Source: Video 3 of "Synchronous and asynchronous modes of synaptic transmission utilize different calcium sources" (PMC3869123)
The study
The authors combine patch clamp recording and live calcium imaging in the caudal primary (CaP) motor neuron of zebrafish larvae, 72–96 h post-fertilization, to ask which calcium sources serve the different modes of transmitter release.

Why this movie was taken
It belongs to the drug tests. Sodium-channel action potentials are blocked with 1 µM tetrodotoxin (TTX), and the neuron is depolarized through the patch pipette from −80 to +50 mV for 2 min. Whether ω-conotoxin GVIA (P/Q calcium channel blocker) was also present is not clearly stated. The neuron is filled through the pipette with the calcium indicator Fluo-4 (grey, brighter when calcium rises) and 0.5 mM EGTA. Spinning-disc confocal; each time point is a flattened stack of 15 sections, 1 µm apart, with 1 s between stacks. Single panel; printed clock 1 to 180 s; scale bar 20 µm. A white dot probably marks the stimulation, as stated for Videos 1 and 2.

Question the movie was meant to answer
Does calcium change in the neuron during prolonged depolarization without action potentials, and if so, where and when?

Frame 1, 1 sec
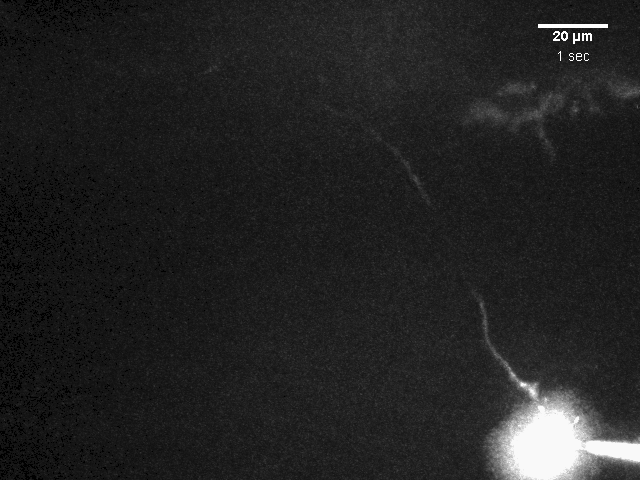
The caudal primary (CaP) motor neuron sits in the spinal cord and sends one main axon out to branch over the ventral fast muscle of its segment. Normally a sodium action potential runs down that axon and opens voltage-gated calcium channels at the boutons, mainly P/Q type at this synapse. The calcium that enters triggers synchronous acetylcholine release, while slower calcium signals could support delayed, asynchronous release. With TTX blocking the spike, the step from −80 to +50 mV asks whether depolarization alone raises calcium, and in which compartment. At +50 mV the driving force on calcium is small near the soma, but voltage probably decays along the axon, so distal channels may face a different potential.

The neuron now appears to be at rest, with no stimulus dot. The soma, joined to the pipette, saturates the detector with Fluo-4, so it cannot report calcium changes. The proximal axon emerges as a thin, dim process, and a fainter stretch continues farther out; the gap between them probably lies outside the imaged depth. No boutons stand out, which fits low resting calcium buffered by EGTA, though incomplete dye filling would look similar. The hazy patches away from the axon have no visible connection to it, so their identity is uncertain.

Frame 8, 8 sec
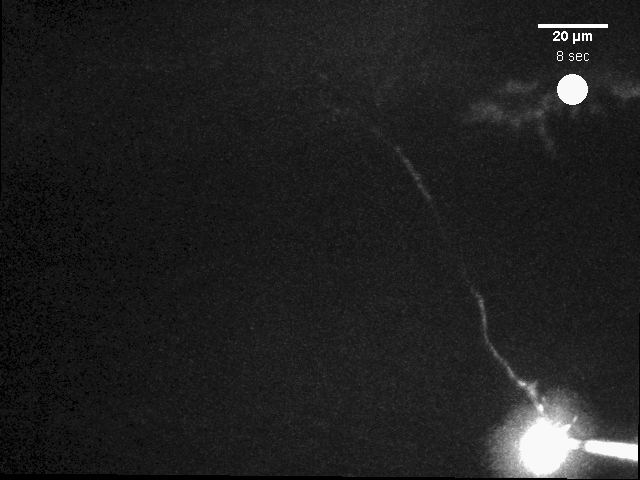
The motor neuron stays at its resting calcium level through clock 7, and the dot at clock 8 probably marks the start of the step to +50 mV. In that same stack the outer part of the proximal axon and the distal stretch brighten by roughly a third, and a faint thread joins them, which shows that they belong to one axon. The axon next to the soma does not brighten, and no boutons or terminal branches light up.

A small, prompt calcium entry along the shaft could produce this, since voltage spreads along an axon far faster than one stack. A slight shift in depth could look the same, because a thin process gains most when it comes into focus. The glow around the soma does not decide between them: it has been shrinking steadily since clock 1, not only now.

The lack of a large, abrupt response in the terminals fits spikes being blocked and little calcium drive near +50 mV at the soma. With a stack only every second and EGTA present, though, a brief or very local calcium entry could be missed. A slow build-up would need longer to show.

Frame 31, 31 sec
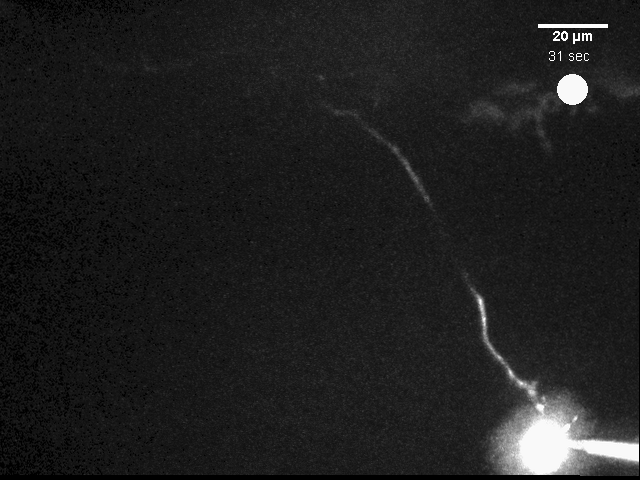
The motor neuron now raises axonal calcium without sodium spikes, and the rise travels outward from the soma. The slight brightening seen at the dot lasts to about clock 13 and then partly subsides in the distal stretch. At 14 the axon next to the soma jumps by about half, nearly doubling by 17–19; the outer proximal shaft follows at 18–27, more than tripling. By 31 the base is dimming again, while the distal axon slowly brightens and a few faint specks appear beyond it, not yet clear boutons.

Roughly 40 µm in about thirteen seconds is near 3 µm per second, far too slow for electrical spread. It fits a calcium wave, probably regenerative release from internal stores, perhaps primed by calcium entry near the soma. Diffusion of calcium-loaded buffer could contribute over this distance. The slow distal gain from about 22 runs ahead of the front, so some local entry or dye arrival is possible there.

The glow around the saturated soma, shrinking until 12, widens by about a third by 16, so somatic calcium probably rises too. The pipette–soma junction changes shape at the same moment, however, so pipette movement or extra dye inflow may add to the signal near the soma. Neither easily explains a base that dims while the outer shaft brightens.

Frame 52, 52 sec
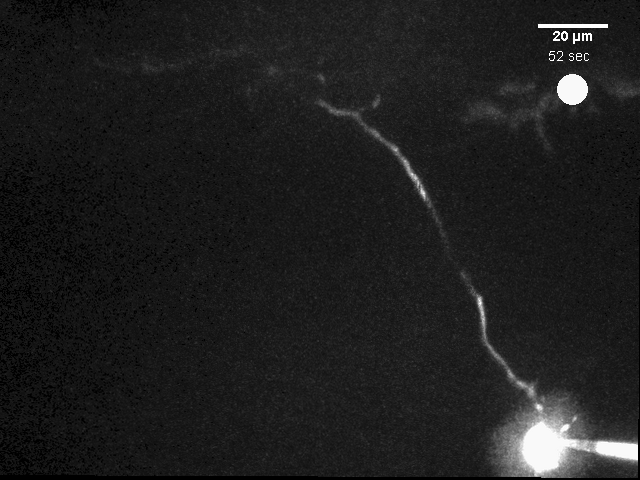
The motor neuron's calcium rise now takes over the distal shaft in one abrupt step. Fluo-4 there creeps up only slowly until clock 40, about 13 s after the outer proximal axon peaked. It then doubles by 44, starting first just beyond the dim mid-shaft stretch and reaching the bend near 46, after which it holds a plateau to 52. A short side branch near the bend becomes distinct around 41–43, while the long far branch gains only slightly and is just visible. Meanwhile the axon near the soma dims, so this is not a uniform gain along the cell, and the unconnected hazy patches do not brighten.

The step crosses roughly 50 µm in five to six seconds, near 10 µm per second, several times faster than along the proximal axon. Diffusion should slow with distance, not pause and then speed up, so this favours renewed release along the way, probably from internal stores. Local entry through calcium channels, or late dye arrival behind the slow creep, could contribute. The branches probably carry release sites, but discrete boutons are not resolved.

The mid-shaft stretch brightens at the same step, yet stays far dimmer than its neighbours. It probably dips partly out of the imaged depth while still carrying the signal.

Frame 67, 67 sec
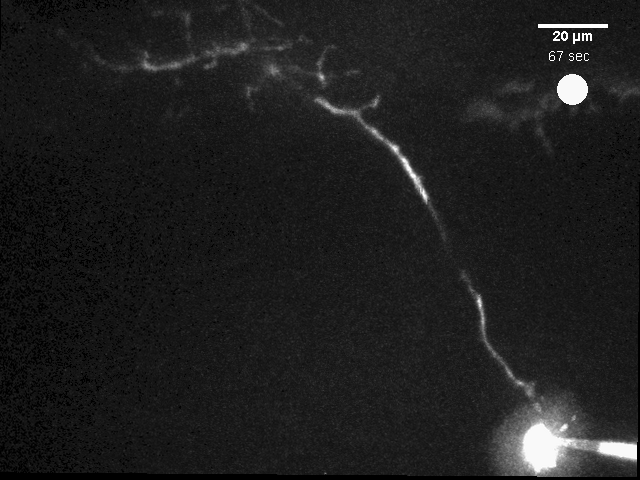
The motor neuron's calcium rise now invades the terminal arbor, where the synapses on muscle lie. Fluo-4 climbs in the last stretch of shaft at about clock 57–60 and in the short branches just beyond the bend at 58–64. The long far branch then brightens sharply from about 63, first at its nearer part and then toward its tip, while fine side twigs emerge.

The front moves along that branch at roughly 10 µm per second, so passive diffusion or slow dye filling explains it poorly. Regenerative store release probably contributes, perhaps helped by the small volume of thin branches; local calcium-channel entry remains possible. Small swellings could be boutons. A sustained rise here could support asynchronous release, but release is not measured.

Behind this front the distal shaft does not recover but gains again, by about a fifth between the high fifties and 63–66, which suggests a further supply of calcium there. The axon beside the soma only falls. It is now dimmer than before the step while the soma's glow keeps shrinking, so loss of dye or light there adds to any calcium clearance.

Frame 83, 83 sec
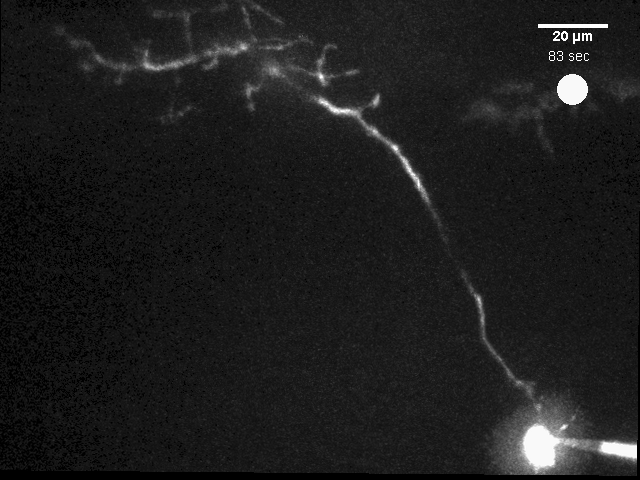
The motor neuron's calcium rise reaches the visible end of its terminal arbor by clock 70, sags, and then climbs a second time. A faint group of twigs beside the far branch appears with the first crest. From 70 to 76–77 Fluo-4 in the far branch falls by about a quarter. During that dip the last stretch of shaft before the arbor jumps by about 40% at 72–76. From about 80 the short branches and the far branch rise again, and by 83 the far branch is slightly brighter than at its first crest.

The terminals therefore receive two pulses of calcium rather than one sustained load. The second follows the same outward order, from distal shaft to arbor, but the proximal axon only keeps dimming, so this pulse probably starts in the distal shaft rather than at the soma. Renewed store release there fits best; a local burst of calcium-channel entry could do the same. Late dye arrival would not make the branch fall and then rise, and a focus shift would not readily give this order.

Supply now again exceeds extrusion and uptake in the terminals. Such repeated elevations could suit asynchronous release.

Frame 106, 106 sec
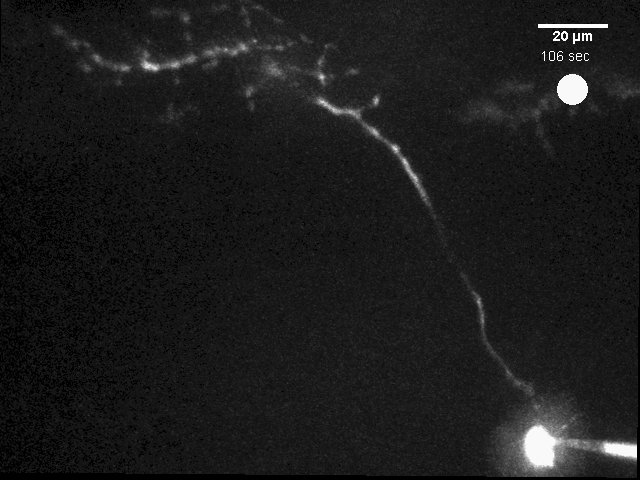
The motor neuron completes its second calcium rise in the terminals, then begins a slow decline. Fluo-4 in the far branch climbs from clock 84 to a peak near 87–88, roughly 1.7 times its first crest, and nearly the whole branch rises within three to four seconds, faster than the first front. The signal holds to about 94, then dims gradually in the far branch and the distal shaft. By 106 it is about a quarter below its peak and the fine side twigs are fainter. No new front leaves the soma.

The larger second rise shows that the first pulse had neither exhausted the calcium source nor saturated the dye. Calcium left in the cytosol, on buffer or in stores by the first pulse may have primed it. Extrusion and uptake then probably outpace supply, as stores run down or calcium channels inactivate. The inner part of the proximal axon is now dimmer than at rest, so bleaching or dye loss also contributes, and the softer twigs suggest some focus drift.

The far branch now looks more beaded, with bright swellings separated by stretches that dim faster. These could be boutons, which hold more dye and perhaps retain calcium longer than the thin segments between them. If so, raised calcium persists near probable release sites, long enough to support asynchronous release.

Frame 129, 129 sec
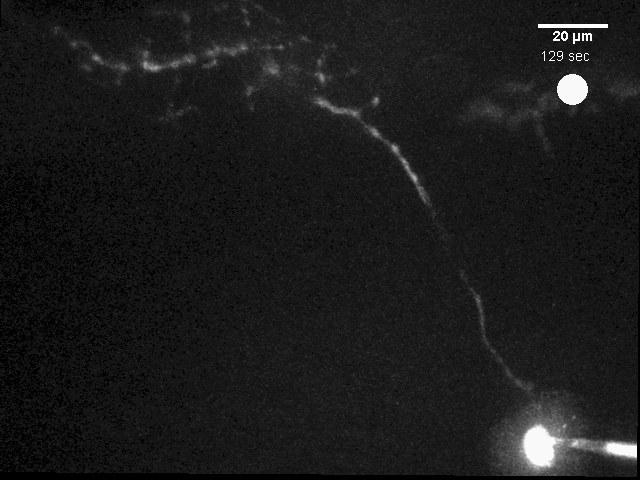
The motor neuron continues to lose axonal calcium slowly, with no further rise. From clock 106 to 129, Fluo-4 falls by about 30% in the far branch and the distal shaft, and the proximal axon dims too. Unlike the rises, this fall has no visible front: shaft and branches fade with nearly the same time constant, close to one minute. Extrusion and uptake therefore probably act all along the axon, with supply waning as stores empty or channels inactivate. If release was regenerative, the lack of a third rise could mean that stores have not refilled.

The dot persists at 129, about two minutes after it appeared, so the step should be ending now, but the decline began well before that. Continued pipette filling should have kept brightening the arbor, so this fall weakens late dye arrival as the main cause of the earlier rises. Loss of indicator is not excluded, because the proximal axon has sunk below its level before the step. The unconnected patches dim by only a few percent here, so a general loss of light explains little of the axon's fall, though bleaching within the cell could add more.

The beaded far branch remains far above its starting level, at about half its peak, so residual calcium probably persists near release sites.

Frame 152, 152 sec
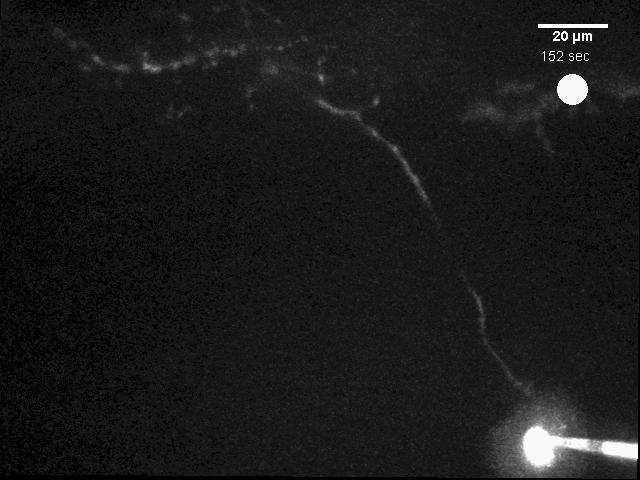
The motor neuron keeps losing axonal calcium slowly, and no further wave leaves the soma. Fluo-4 fades in the distal shaft and far branch, while the proximal axon, already dim, changes little. The thin stretches of the far branch now fade into a row of separate spots, as expected if swellings, probably boutons, hold more dye or clear calcium more slowly.

The dot is still on 144 s after it appeared, longer than the stated 2 min step, so it does not mark when depolarization ends. If the step began at clock 8, it ended near 128, yet the fade keeps much the same rate through that time. Terminal calcium therefore does not closely follow membrane voltage, which fits slow clearance after store release better than channel entry sustained until the end, although EGTA and Fluo-4 would also smooth any drop.

The pipette–soma junction brightens from about 141 without any clear axonal rise, so extra dye or a depth shift there does not by itself produce a wave.

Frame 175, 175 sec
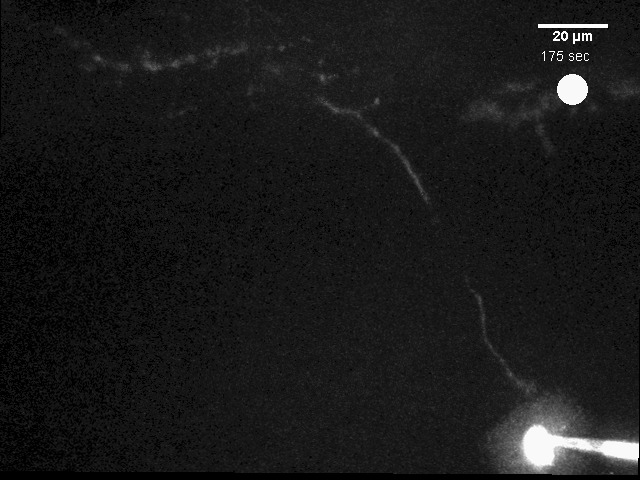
The motor neuron continues its slow recovery, clearing calcium from its terminals without starting another wave. From clock 152 to 175, Fluo-4 fades further in the distal shaft and far branch, and the fine side twigs sink close to background, though slight blurring there suggests that focus drift adds to the loss. The inner proximal axon changes little, at roughly half its level before the step. Resting calcium is unlikely to have halved, so it has probably lost dye to bleaching or leaves the focal depth.

The brightest swellings of the far branch now dim as well, but less than the links between them. Since the peak the swellings have lost about seven-tenths of their signal and the thin stretches about four-fifths. Boutons may therefore clear calcium more slowly, as their lower surface-to-volume ratio would predict, although blur hides thin segments first.

The far branch remains several times brighter than at the start, so calcium may still be above rest more than 100 s after the first front arrived; dye that entered during the recording could also leave it brighter. The slow fall fits pumps and uptake unloading calcium from EGTA and Fluo-4, with bleaching a likely contributor. The outward order of the rises still favours store release, but without a store or channel blocker tested here, the source stays unproven.

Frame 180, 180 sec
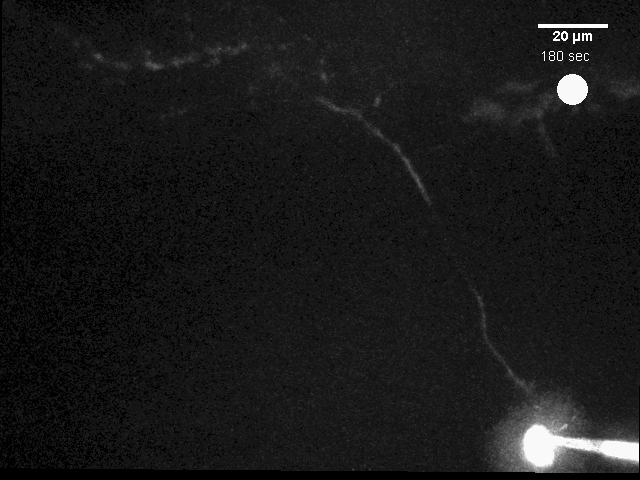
The motor neuron shows no new calcium event in these last five seconds. Fluo-4 in the shaft and terminal arbor varies only about as much as it flickers from one stack to the next, so recovery is now too slow to follow over so short a time, and no further wave leaves the soma.

The dot stays on to the end, so the movie never shows when the step stopped. Even so, the terminals began to decline about 80–85 s after the dot appeared, less than 2 min, so their calcium probably fell while the neuron was still depolarized.

Overall, prolonged depolarization without sodium spikes was followed by a slow calcium rise travelling in steps from near the soma into the terminals, and then by a second, larger terminal rise that began in the distal shaft. Internal release probably carried both, but neither its source nor any transmitter release was tested here.

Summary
The zebrafish CaP motor neuron normally uses sodium spikes to open calcium channels at its terminals on muscle. Here TTX blocked spikes and the pipette depolarized the cell, probably from clock 8. At rest, Fluo-4 showed only a dim axon and almost no arbor. A slight axonal brightening came with the dot. Calcium then rose beside the soma at 14, along the proximal shaft by 27, abruptly through the distal shaft at 40–46, and through the arbor at about 57–70. The average spread was 3–4 µm per second, in steps, much slower than electrical spread. The far branch sagged by a quarter to 77, then a second rise, traceable from the distal shaft but not from the soma, lifted it to a higher peak near 88. This fits repeated release, probably from internal stores, though stores were not tested. Fluo-4 then faded along the axon without a front, with a time constant near one minute, as pumps and uptake probably outpaced supply. The proximal axon ended below its resting level, so bleaching or dye loss contributed. No third rise appeared by 180.

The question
Yes, calcium probably rises without sodium spikes, travelling from the proximal axon into the terminals, followed by a second terminal rise. Clock 1 shows the resting state, 52 the distal shaft after its step, 83 the start of the second rise in the far branch, and 152 and 180 the partial decline. The order resembles the paper's GVIA movie, where calcium runs from soma to tips within about 3 s; in its control movie terminal tips rise within about 0.3 s of the dot, before the distal shaft. The second TTX movie also shows two distal rises, but only after about 2 min. The answer is fairly clear for axon and arbor but only partial overall. The soma saturates, the dot never marks the end of the step, and dye entry, bleaching or focus could alter a single-wavelength signal. There is no undepolarized control. The calcium source stays open, especially as ω-conotoxin use is unclear, and transmitter release was not measured.

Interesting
1. The terminals rise twice, at 65–70 and 80–88, and the second rise is about 1.7 times larger. Calcium left by the first pulse may prime stores or release channels, or local calcium channels may reopen. I am fairly confident of two rises but unsure of the cause. Store-calcium imaging, with stores emptied by thapsigargin or external calcium removed, would separate these.

2. The front moves in steps: about 3 µm per second near the soma, a pause of some 13 s, then about 10 µm per second or more farther out. Thin branches may need less calcium to trigger release, or local channels may add entry. In a model, buffered diffusion stays local and release from stores extends the reach, but its waves run near 1 µm per ms, far faster than here [PMC6045568], so the mechanism is not settled. Confidence is moderate for the steps and low for the cause. Faster imaging with a calcium-insensitive reference dye would test this.

3. The fading far branch becomes a row of spots by 152, and thin stretches lose more signal than swellings. These may be boutons with slower clearance, or blur may hide thin segments first. Confidence is moderate for boutons and low for handling. Ratiometric imaging with labelled synaptic vesicles and postsynaptic receptors would tell.

